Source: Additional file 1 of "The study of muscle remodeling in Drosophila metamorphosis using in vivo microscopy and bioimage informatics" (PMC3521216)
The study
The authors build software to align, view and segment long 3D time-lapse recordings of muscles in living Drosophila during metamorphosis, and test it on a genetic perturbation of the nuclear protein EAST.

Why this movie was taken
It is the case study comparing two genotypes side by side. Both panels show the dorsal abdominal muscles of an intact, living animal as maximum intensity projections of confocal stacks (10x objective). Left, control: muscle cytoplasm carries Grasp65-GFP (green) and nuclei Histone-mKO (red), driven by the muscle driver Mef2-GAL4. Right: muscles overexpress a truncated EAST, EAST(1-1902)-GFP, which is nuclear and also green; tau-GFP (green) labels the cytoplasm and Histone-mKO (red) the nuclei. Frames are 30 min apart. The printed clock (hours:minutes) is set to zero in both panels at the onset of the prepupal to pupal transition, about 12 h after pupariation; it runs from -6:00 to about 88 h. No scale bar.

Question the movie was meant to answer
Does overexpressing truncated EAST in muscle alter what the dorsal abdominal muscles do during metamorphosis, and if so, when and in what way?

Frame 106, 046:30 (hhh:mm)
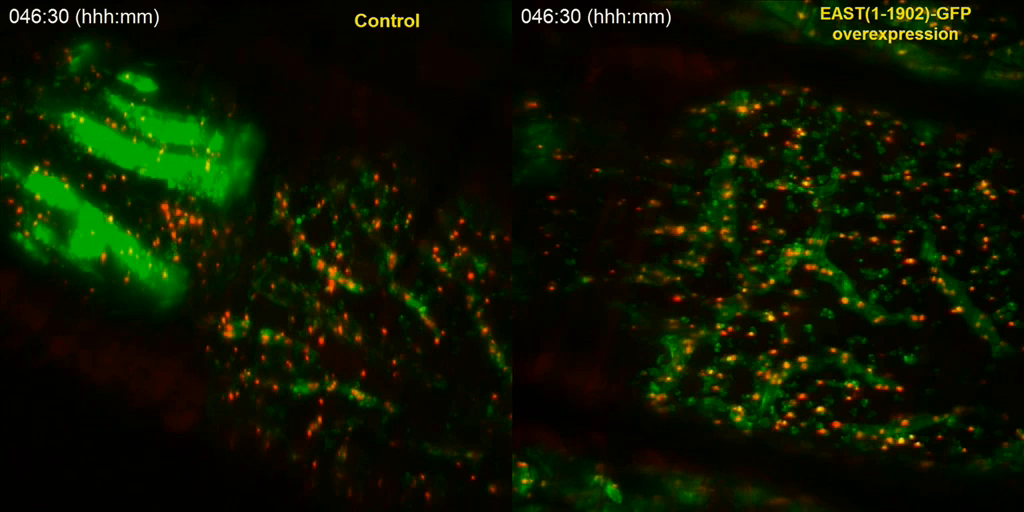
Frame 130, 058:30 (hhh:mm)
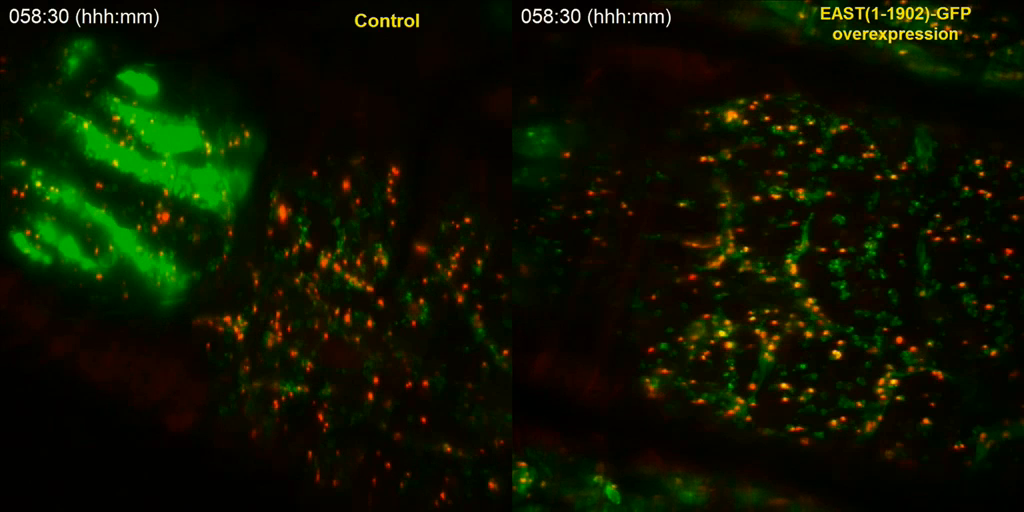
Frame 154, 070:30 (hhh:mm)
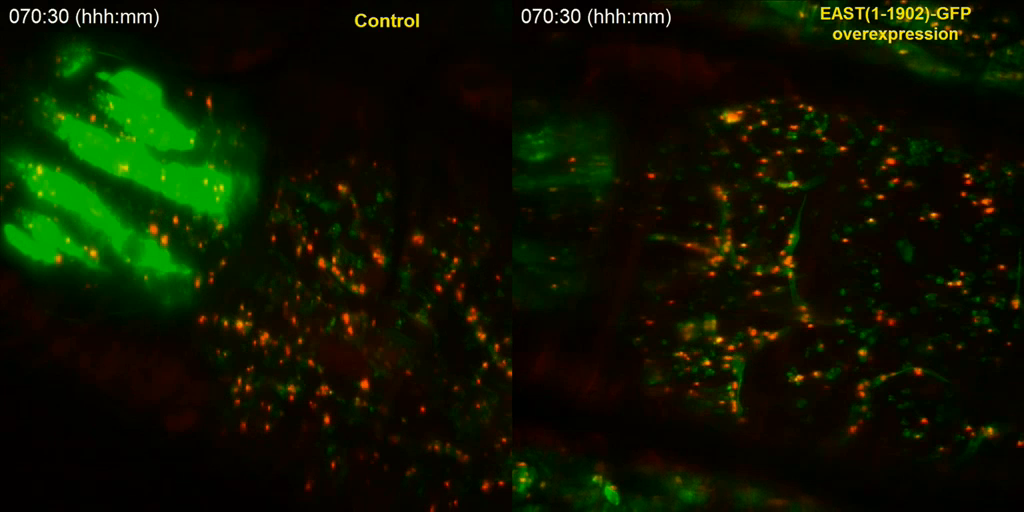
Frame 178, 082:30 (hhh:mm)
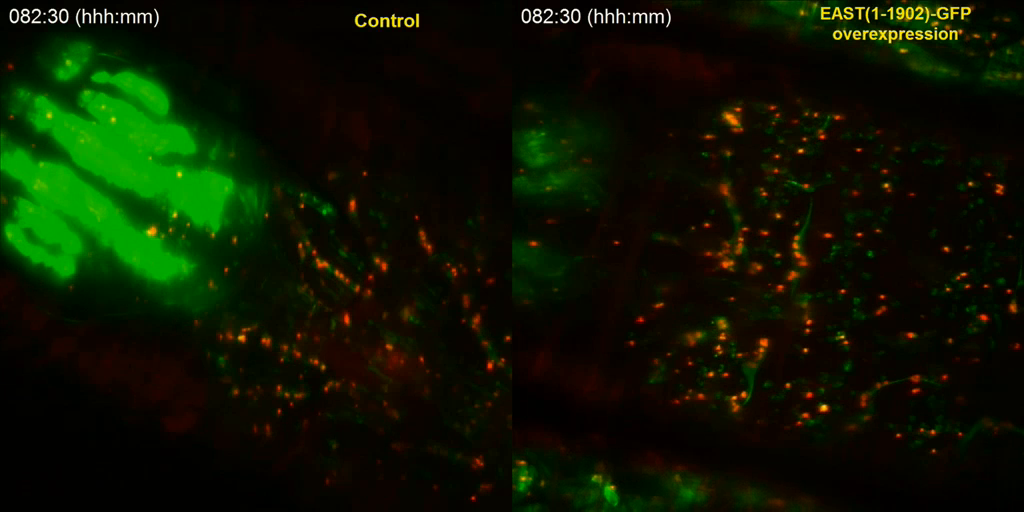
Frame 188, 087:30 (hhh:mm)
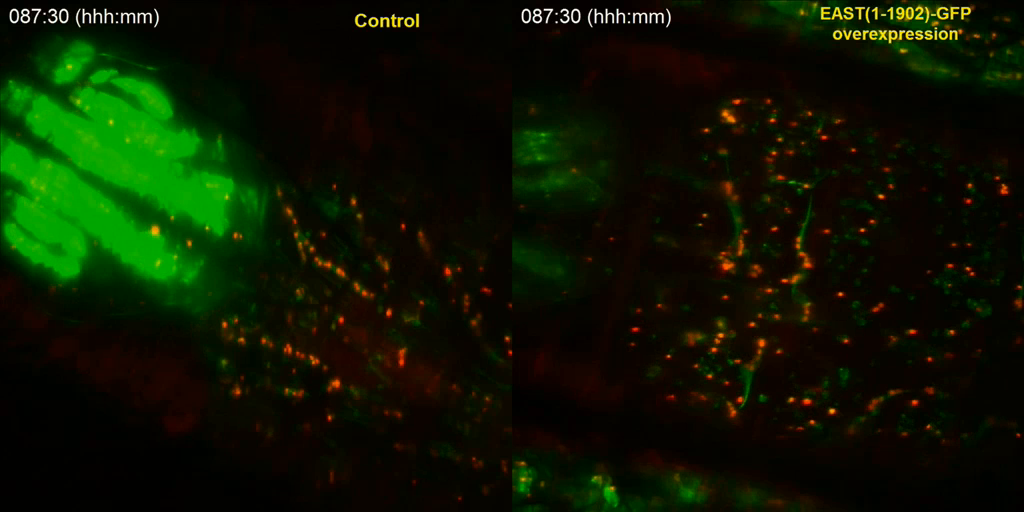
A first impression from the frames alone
A thin transverse filament with clustered nuclei reaches the dorsal midline: collapsed spared fibre, or a different muscle such as an alary muscle?. Frames show an oblique, arch-like fibre (about 46:30 to 50:00) replaced by a nearly straight filament across the body axis. It keeps rows of nuclei for more than 20 h and reaches the strip that was muscle-free earlier. A second, more anterior transverse row runs roughly parallel. Established knowledge: dorsal body-wall muscles do not normally cross the midline, whereas alary muscles run transversely to the heart and some are remodelled at metamorphosis. Inference: these may be alary or heart-associated muscles uncovered by clearance, fibres re-anchored at the wrong site, or remnants of two sides joined. My notes considered only lost or altered attachment of a spared body-wall fibre.

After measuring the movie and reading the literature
Spared back muscles end up crossways in mutant pupae
In one pupa overproducing a shortened EAST protein, two slanted larval back muscles that survive metamorphosis were followed as they became crossways strands meeting near the midline, so they are not newly uncovered heart-associated muscles, and the source paper already shows this end state.

The question was whether the transverse filament late in the EAST(1-1902) animal is a spared body-wall fibre or another muscle, such as an alary muscle, exposed by clearance. Depth, tendon cells and alary markers cannot be tested in this projection, and there is one animal per genotype.

The filament is real. It lies across the body axis from about frame 118 to the end with a row of nuclei, and its inner nuclear cluster lies in the strip that was muscle-free earlier. Registration is stable to under 2 pixels. Counting nuclei does not by itself prove a lasting row: neighbouring boxes sometimes match it.

Two filaments, one per side, meet there, and both were followed back to thick oblique fibres. The upper chord turns from 41 degrees to 104 and stays near 92; the mirror fibre goes from 167 to 99-117; the midline is at about 20. Most of the turn falls in frames 114-126. An automatic orientation measure agrees for the upper fibre but is weak, and does not settle for the mirror fibre or the anterior row. The anterior row emerges from a broad patch and was not traced.

How the turn happens is less certain. All four trackable oblique fibres carry a perpendicular segment or tail at the anterior-lateral end. In two, the posterior arm then thins and vanishes, leaving a transverse remnant. One stays hooked to the last frame. In the fourth the lateral tail breaks instead, after the body had swung towards the axis. So posterior release is not a rule, and lateral pulling or re-anchoring is nearly as likely as the driver. In the control, none of four remaining fibres looks transverse at the end, and one keeps chords of 35-45 degrees.

The source paper already reports the outcome. Figure 3g' points its arrow at this filament, the legend describes irregular orientations, and the text attributes it to remodelled internal oblique muscles whose fibres collide from opposite sides. Figure 6b plots the loss of straight shape. Figures 1, 2, 4 and 5 do not show this animal.

A later paper reports that normal internal oblique muscles rotate and form temporary extensions perpendicular to the midline, gone by 60 h. The EAST fibres may retain that normal stage, which is untested. Detachment of these muscles after AMPK-alpha loss and misoriented adult muscles after perdido loss are also known.

The finding is therefore explained and in print. What remains is a description of the order of events in two fibres.

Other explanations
1. Alary or heart-associated muscle uncovered by clearance (about 5% for the two followed filaments; cannot be judged for the anterior row). Against: 2 of 2 followed back to oblique fibres, hooked intermediates. For: transverse, near the heart, no depth measurement.
2. One fibre made by fusion of both sides (about 5%). Against: separate filaments with nuclei and a gap between; the paper says collision.
3. Lateral re-anchoring or a lateral pull as the driver, with end loss as a consequence (about 45%). For: the lateral tail precedes loss of the posterior arm (frames 98-106 before 114-126) and occurs in 4 of 4, whereas posterior loss occurs in 2 of 4. Not separable from release without tendon markers.
4. Carriage by the adult epidermis replacing the larval one: not separable.
5. Drift, focus or display artefact (under 2%): shift under 2 px; two sides turn opposite ways.
6. New adult muscle (about 3%): traced origin speaks against it.
Rivals 3 and 4 concern mechanism and are compatible with the DIOM identity.

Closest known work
Nearest: PMC3521216 (source, opened): same animal, same filament, already called misoriented remodelled DIOMs from two sides colliding. Left as new: only the order of events in two fibres and the variable fate of two others.
PMC4785973 (opened at passages): normal DIOMs rotate and form temporary extensions perpendicular to the midline, gone by +60 h, shortening delayed by yki RNAi; central nuclear clustering at about +50 h. Differs: temporary, no transverse end state reported in those passages.
PMC4855724 (opened at passages): AMPK-alpha RNAi detaches DIOMs, which round into floating spheroids. Differs: not a transverse filament.
PMC4095857 (opened at passages): perdido RNAi misorients adult dorsal muscles (45 degrees or more) and detaches persistent larval muscles as myospheres. Differs: the misoriented ones are new adult muscles.
PMC5504860 (opened at passages): nuclear clustering and single rows are normal stages in DIOMs.
PMC10822924 (opened at passages): alary muscle review, basis for the rejected rival.
PMC4290658 (opened at passages): analysis tool; nothing on misorientation found.
Wasser 2007 (EAST and Chromator) known only as a citation; not opened.

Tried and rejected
Alary muscle: rejected for the two followed filaments. One filament crossing the midline: rejected. Drift or splice: rejected. My first draft said posterior release was the general route and that the anterior row came from an oblique fibre; the wider sheets showed release in only 2 of 4 and an untraced origin for the row, so both were narrowed. Structure tensor: too weakly coherent for timing, and unsettled in the mirror fibre and anterior row. Nuclear count: no clean separation of the row, since other boxes overlap and the box was as full before the turn. Kymograph: mixes fibres, not used for identity.

